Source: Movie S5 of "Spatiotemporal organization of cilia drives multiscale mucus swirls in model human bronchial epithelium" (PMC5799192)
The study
The authors grow human bronchial epithelium at the air-liquid interface, from biopsies of control subjects and of patients with asthma or COPD, or as commercial cultures. The cultures contain basal cells, mucus-producing goblet cells and ciliated cells. The authors measure ciliary activity and how it relates to mucus transport on the surface.

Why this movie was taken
It is part of the description of mucus transport at the scale of the culture chamber, with the native mucus on the epithelium. It is a single greyscale panel showing the central part of the chamber, about 2 mm in diameter, as a round field; the whole chamber is given as 6 mm. No fluorescent marker is mentioned for this movie; the methods say mucus was followed through its own heterogeneities or added 1-µm beads. The donor group of this culture is not stated. The printed clock runs from 0.00 to 60.48 s over 379 frames, about 0.16 s apart. Scale bar 200 µm.

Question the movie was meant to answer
Does the mucus on the epithelial surface move over this field, and if so, in what pattern and over what distance?

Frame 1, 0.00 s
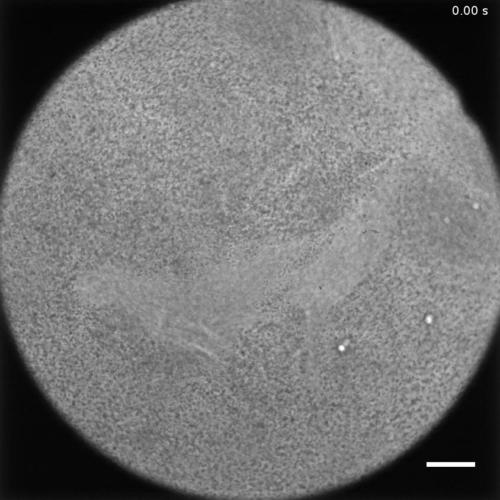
This is a human bronchial epithelium rebuilt at the air-liquid interface. Basal cells sit on the support and renew the layer, goblet cells secrete mucins that swell into a gel, and ciliated cells beat in the thin periciliary liquid beneath it. In airways generally, each cilium pushes the mucus with its tips during the effective stroke and recovers bent, closer to the cell surface. Mucus travels far only if many ciliated cells, often in separate patches, push in compatible directions; in other bronchial cultures in closed chambers, coordinated beating drives the mucus into rotation, clockwise or counterclockwise (PMC4975472). The experiment asks whether that order extends over about 2 mm, well over a hundred cell widths.

The field carries a fine mottling roughly at the scale of single cells, which could belong to the epithelium, to relief in the mucus above it, or to both. A smoother, bent band crosses the middle and weakens the mottling, so it is probably thicker or more uniform mucus, although a fold or uneven focus could look similar. A few bright round bodies are about 10–20 µm across, too large to be single 1-µm beads, and are perhaps shed cells or mucus clumps. Fibrous streaks lie at the band's lower edge and may be mucin strands or ridges of the tissue. One frame cannot show which of these belong to moving mucus and which are fixed.

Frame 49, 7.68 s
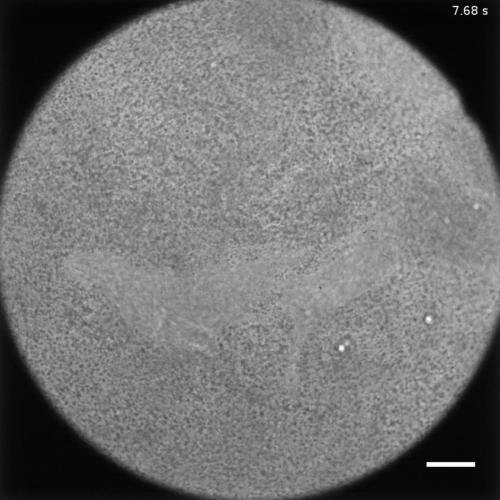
The mucus is moving, and it is turning clockwise as one connected sheet over an epithelium that stays put. The left end of the smooth band has climbed and shifted outward by roughly 110 µm, about 14 µm/s, while its right arm has sunk and the strand hanging below has drifted leftward. The fine mottling above and below the band circulates the same way on every side of the field, so most of it lies in the mucus or on its surface. Together these give a turn of about 9° around a point near the middle of the field, gradual throughout the interval. The band largely keeps its bent outline, which suggests that the mucin gel is cohesive enough to pool pushes from many ciliated cells whose beat directions are probably arranged around the centre. Individual cilia cannot be resolved here.

The bright round bodies did not move and are probably stuck to or below the epithelium. The fibrous streaks also keep their places and only lose contrast as the band's lower edge slides over them, so they too are probably fixed. The band shifting relative to both argues against a tissue fold or stage drift.

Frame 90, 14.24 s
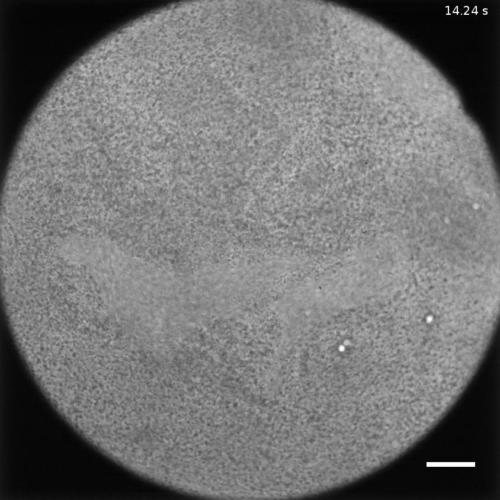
The mucus sheet keeps turning clockwise at the same pace, so the ciliated cells are sustaining the drive. The left tip of the smooth band advances another 85–95 µm, about 13–14 µm/s, moving mostly up and slightly outward. The hanging strand swings leftward, its free end moving about 80 µm and farther than its root. The right arm sinks. The sheet as a whole turns about 8° around a point close to the middle of the field, which at this rate would take about five minutes per revolution.

Speed rises almost in proportion to distance from that point, from about 4 µm/s at 0.2 mm to about 20 µm/s at 0.9 mm. A cohesive mucin gel turning nearly as one piece would do this, and a near-linear rise is also reported for mucus rotating in other bronchial cultures (PMC4975472); a layer driven everywhere by well-aligned cilia could look the same. The gel is not fully rigid: the left arm becomes blunter, probably through slow shear. The fibrous streaks fade further without moving as mottled mucus replaces the smooth band above them, and the bright bodies stay in place, supporting attachment of both to the epithelium.

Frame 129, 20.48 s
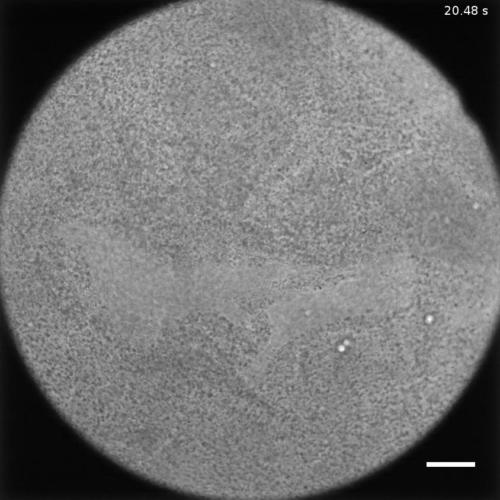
The ciliated epithelium keeps driving the mucus clockwise without a pause. The left tip of the smooth band climbs another 75–85 µm at about 13 µm/s, gel in the far right arm moves down by about 100 µm at 16 µm/s, and the free end of the hanging strand swings about 80 µm toward the left. These opposed movements fit one vortex spanning the field, which turns nearly 8° in this interval, so a revolution would take about five minutes.

The mucin gel also deforms. The strand leans farther from its root, the notch beside it sharpens, and mottled texture cuts deeper into the band's upper edge near the right arm. Local turning rates differ between sectors, roughly 1–1.7° per second, so uneven ciliary push or friction is probably shearing the gel, though changing thickness could contribute to the outline.

A small fixed body in the upper epithelium brightens and dims from one second to the next as mottled mucus glides over it. The moving mucus surface probably bends the light, so such flicker is no sign that the body itself changes.

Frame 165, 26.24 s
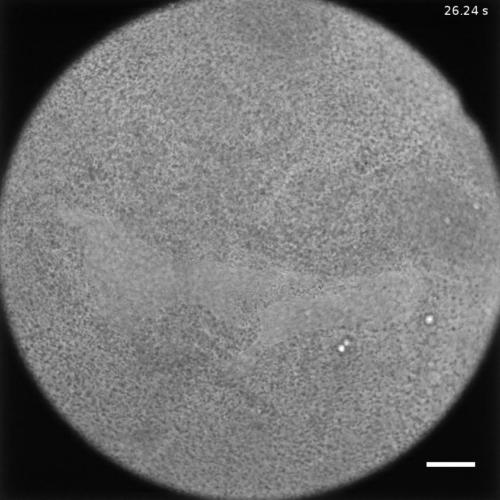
The mucus vortex stays plain on all four sides, with identifiable material above the smooth band to follow as well as below it. A dark speckled patch in the upper left sharpens and drifts right and slightly up by about 70 µm, and a pale patch above the band slides right. Meanwhile the left tip climbs about 70–75 µm, the right arm sinks about 70 µm and the strand's end swings left about 75 µm. These displacements circle a point near the middle of the field, and the sheet turns about 7°.

The ciliated cells keep up a nearly constant drive: these features move at roughly 12–14 µm/s, and mucus nearer the rim at 20 µm/s or more, as expected for a body turning together. The strand is shorter and more oblique and the left tip narrows, so the gel probably still yields locally while turning as a whole. The brightest bodies remain fixed; the small upper one is only fainter, probably because mottled mucus passes over it.

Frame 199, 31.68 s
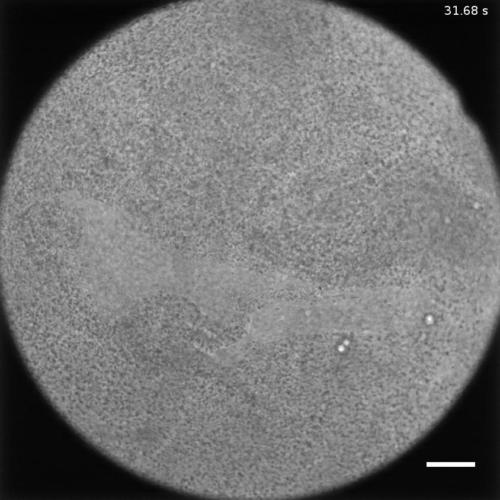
The ciliated cells keep the mucus vortex turning clockwise at a steady pace. The left tip of the smooth band climbs about 70 µm at 13 µm/s, no longer drifts outward and leans slightly inward, as material should once it has rounded the outermost point of a circular path. The speckled patch at upper left moves about 70 µm up and rightward, and the right arm sinks about 65 µm. The whole sheet turns about 7° around a point near the middle of the field, which keeps the revolution time near five minutes.

The strand's end moves about 80 µm, slightly farther than the left tip, although it lies closer to the centre, so it is turning faster and the gel is probably still shearing there. Short fibrous streaks beside the strand become clear in the same place where streaks lay at the start, while the mucus around them passes on. They are therefore probably anchored to the epithelium or lie below the moving layer, and their clarity depends on what glides over them. The bright bodies stay fixed beneath.

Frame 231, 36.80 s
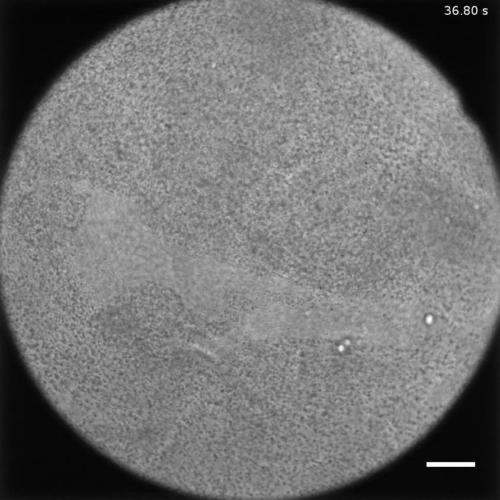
The ciliated cells keep driving the vortex without a visible slowdown. The left tip of the smooth band travels another 70 µm or so, about 13–14 µm/s, and now moves clearly inward as well as up, continuing its curved path around the centre. Mottled mucus beneath the left arm streams left and up at roughly 20 µm/s, about 100 µm in this interval, and the upper edge of the right arm sinks by about 55–60 µm, while the bright bodies stay fixed.

The hanging strand loses its distinct outline and merges with mottled mucus, probably because the gel there is being sheared and thinned as it is swept round under the band. As it clears, a short fibrous streak stands out sharply and holds its position while the surrounding mucus passes, further evidence that the streak is anchored to the epithelium or lies below the moving layer.

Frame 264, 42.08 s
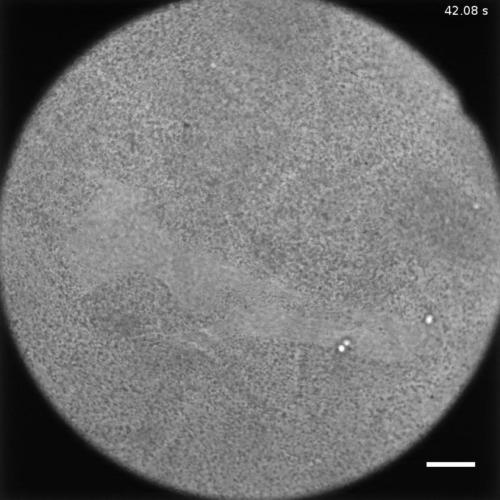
The ciliated epithelium keeps turning the mucus clockwise, with no sign of slowing. The left tip of the smooth band moves up and inward by about 70 µm, mottled mucus beneath it streams up and left by roughly 100 µm, and the upper edge of the right arm sinks by nearly 60 µm.

A small dark clump in the upper-left mucus travels about 75 µm, 14–15 µm/s, going almost straight right where a rigid disc would still carry it slightly upward. It moves as fast as the left tip although it lies about 100 µm nearer the centre, so it circles at a higher angular rate, about 1.4° per second against 1.1. The gel is probably sheared by stronger or differently aimed ciliary patches, so the vortex is coherent without being one solid piece.

The right arm now slides across the paired bright bodies without carrying them, further evidence that they are attached. The short fibrous streak fades in place while another sharpens beside it, which favours mucus passing over anchored material.

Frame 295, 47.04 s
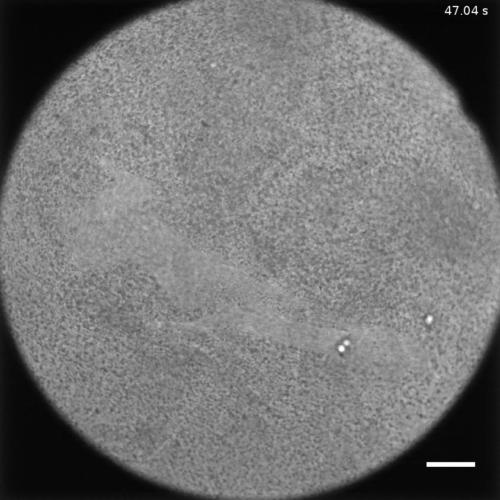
The ciliated cells sustain the clockwise mucus vortex through this interval. The left tip of the smooth band moves about 70 µm inward and up, near 14 µm/s, and narrows to a small pale spur, while the upper edge of the right arm sinks by about 55 µm, uncovering mottled material behind it and spreading farther around the paired bodies, which stay attached.

The small dark clump at upper left travels about 75 µm at 15 µm/s, almost straight right. It keeps pace with the left tip while lying closer to the centre, where a rigid disc would carry it more slowly. This supports sustained shear within the gel, probably because ciliary push differs between patches, although the clump could ride at a different height in the mucus.

A thin pale strand becomes visible trailing from the band toward the left, where the flow should have carried the strand that earlier hung below it. If it is the same mucin, the flow has swung it far more than the band and laid it nearly along the local stream. The broad dark shading beneath the left arm stays in place while mucus moves over it, so the shading probably comes from the epithelium, its support or the illumination.

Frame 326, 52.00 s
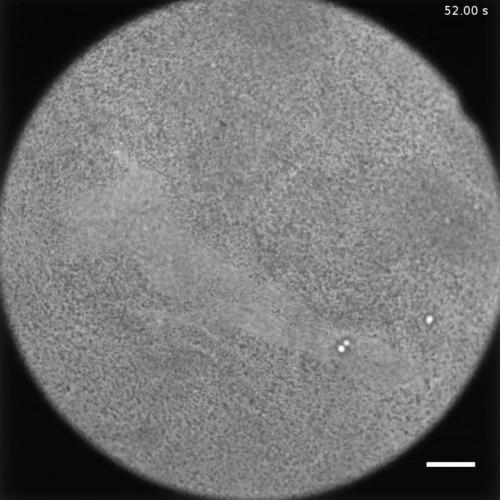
The ciliated cells turn the mucus vortex slightly faster than before, about 1.3° per second, and the gel at its leading end stays drawn out. The pale spur at the left tip of the smooth band sharpens and moves about 75 µm inward and up, near 15 µm/s, while the band's lower left edge retreats upward by only 50–60 µm. The dark clump at upper left again runs almost straight right at about 15 µm/s. The spur probably persists where faster mucus pulls on slower neighbouring gel and aligns its mucins, though a change of focus could also sharpen it.

The right arm keeps sinking past the attached paired bodies. These bodies flickered while mottled mucus passed over them but shine steadily now that smooth mucus covers them, so the smooth mucus probably has a more even surface. Small bodies inside the left arm also stay put as the band passes, so they are not carried by the mucus.

Since the start, the left tip has travelled roughly 700 µm, and the sheet as a whole has turned about 65°, a little over a sixth of a turn.

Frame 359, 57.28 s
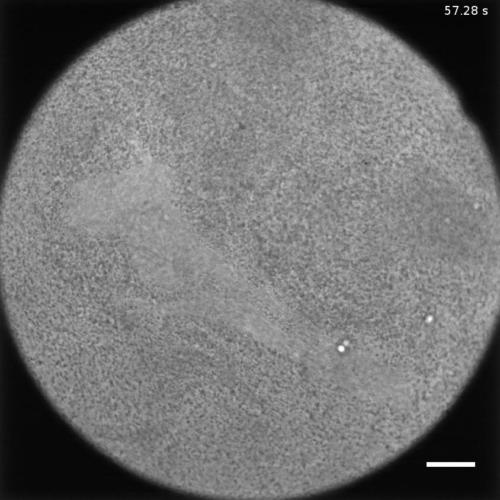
The ciliated cells keep the mucus turning clockwise, at about 1.3° per second, and the band changes direction as material rounds the vortex. The pale spur moves about 80 µm inward and up, near 15 µm/s, while the lower edge of the left arm follows by roughly 60 µm. The spur persists and steepens slightly, so it is probably a cohesive mucin strand being turned by the flow.

The dark clump travels about 80 µm at the same speed, but its path now tips slightly downward, as expected once material passes the top of a circular orbit. The clump lies roughly 550 µm from the centre and the spur nearly 700 µm, so equal speeds still mean that the inner material circles faster, a sign of modest shear within the vortex.

The right arm keeps sinking past the attached paired bodies. The smaller one dims in place, perhaps because the overlying mucus has changed or focus has shifted slightly.

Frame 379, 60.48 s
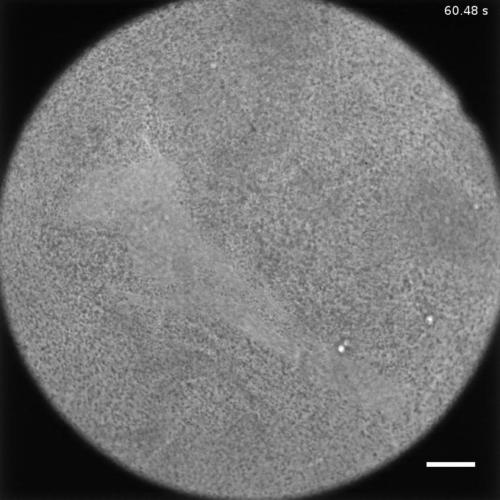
The ciliated cells are still turning the mucus clockwise as the recording ends, roughly 10% faster than at the start; what raised the pace is not shown. In this short interval the pale spur moves about 45–50 µm inward and up, and the dark clump moves about 50 µm to the right and downward. Both travel near 15 µm/s, with the clump's path tipping further down as it rounds the top of the vortex. The spur survives intact, which supports a cohesive mucin strand rather than a passing focus effect.

The paired bodies stay put beneath the mucus, and a small body in the upper epithelium sharpens in place, one more of its brief flickers as mottled mucus passes over attached material.

Over the minute, the gel has carried its leading end roughly 800 µm, and the sheet as a whole has turned about 75°, about a fifth of a turn. The mucus therefore moves across the 2 mm field as one slightly deforming vortex, needing about five minutes per revolution, or four and a half at the final pace. The ciliary alignment behind it remains inferred, and neither a full turn nor the chamber's outer region was seen.

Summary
In this reconstructed bronchial epithelium, goblet cells supply mucins that form a cohesive gel, and ciliated cells presumably drive it from beneath; neither cell type is resolved here. From 0 to 60.48 s the mucus turns clockwise without a pause, on every side of a point near the middle of the field. The sheet turns about 1.2° per second until roughly 40 s and about 1.3° by the end, close to 75° in all, or about five minutes per revolution. Speed rises almost in proportion to radius, from about 4 µm/s at 0.2 mm to about 20 µm/s at 0.9 mm, as in other rotating bronchial cultures (PMC4975472). The left tip of the smooth band covers roughly 800 µm along a curved path. Bright bodies and fibrous streaks keep their places throughout, which argues against stage drift and suggests attachment to or below the epithelium.

The turn is nearly but not fully rigid. Local rates range from about 0.9 to 1.9° per second between sectors. Following the texture, the band's two arms each turn by about 75°, while the right arm lengthens by about a third and the left shortens. The strand hanging below swings farther, nearly 100°. A spur forms at the leading tip by 47 s and persists to the end.

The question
Yes, the mucus moves, as a clockwise vortex spanning the whole 2 mm field. The frames at 0, 20.48, 36.80, 47.04 and 60.48 s show this clearly: the band's left side climbs and curves inward while its right side sinks past stationary bodies, and mucus above the band passes right, then downward. Individual features can be followed for roughly 800 µm; mucus near the rim, at 20–25 µm/s, would cover more than 1 mm in the minute. The answer is clear for movement and pattern, but partial for maximum distance: no full turn is recorded, the outer chamber is unseen, and ciliary direction is not measured.

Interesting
1. The gel deforms while rotating, and its spur survives. The gel probably undergoes uneven ciliary drive or drag, with mucins aligning locally. I am confident of the deformation, less so of its cause. In the companion movie of beads on a mucus-free epithelium, the beads circle the other way at about 3.8° per second, so chamber-scale rotation does not require a mucus gel and can take either sense; the cultures may differ in other ways. Bead velocity maps combined with high-speed maps of beat direction and ciliary density, before and after removing mucus, would test this. In related cultures, cilia reoriented over about a day beneath moving mucus (PMC7242329), so flow and beat direction may reinforce each other.

2. The paired bodies flicker while mottled mucus passes over them but shine more steadily under the smooth band, from about 40 to 55 s. The band may be mucus with a more even air–liquid surface, which opens an optical window. Confidence is low to moderate, because focus could contribute and another fixed body does not behave this way. Optical coherence tomography or labelled-mucin z-stacks could measure thickness and relief there.

3. A fibrous streak lies in the same place at 0 and 36.80 s, though indistinct at 20.48 s, and similar fixed streaks lie elsewhere in the field. They could be mucin tethered to goblet cells, as proposed for mucus bundles in pig airways (PMC8620232), or features of the epithelium or support. I am fairly sure they are fixed, unsure what they are. MUC5AC/MUC5B staining, and imaging before and after gentle washing, would help distinguish these.

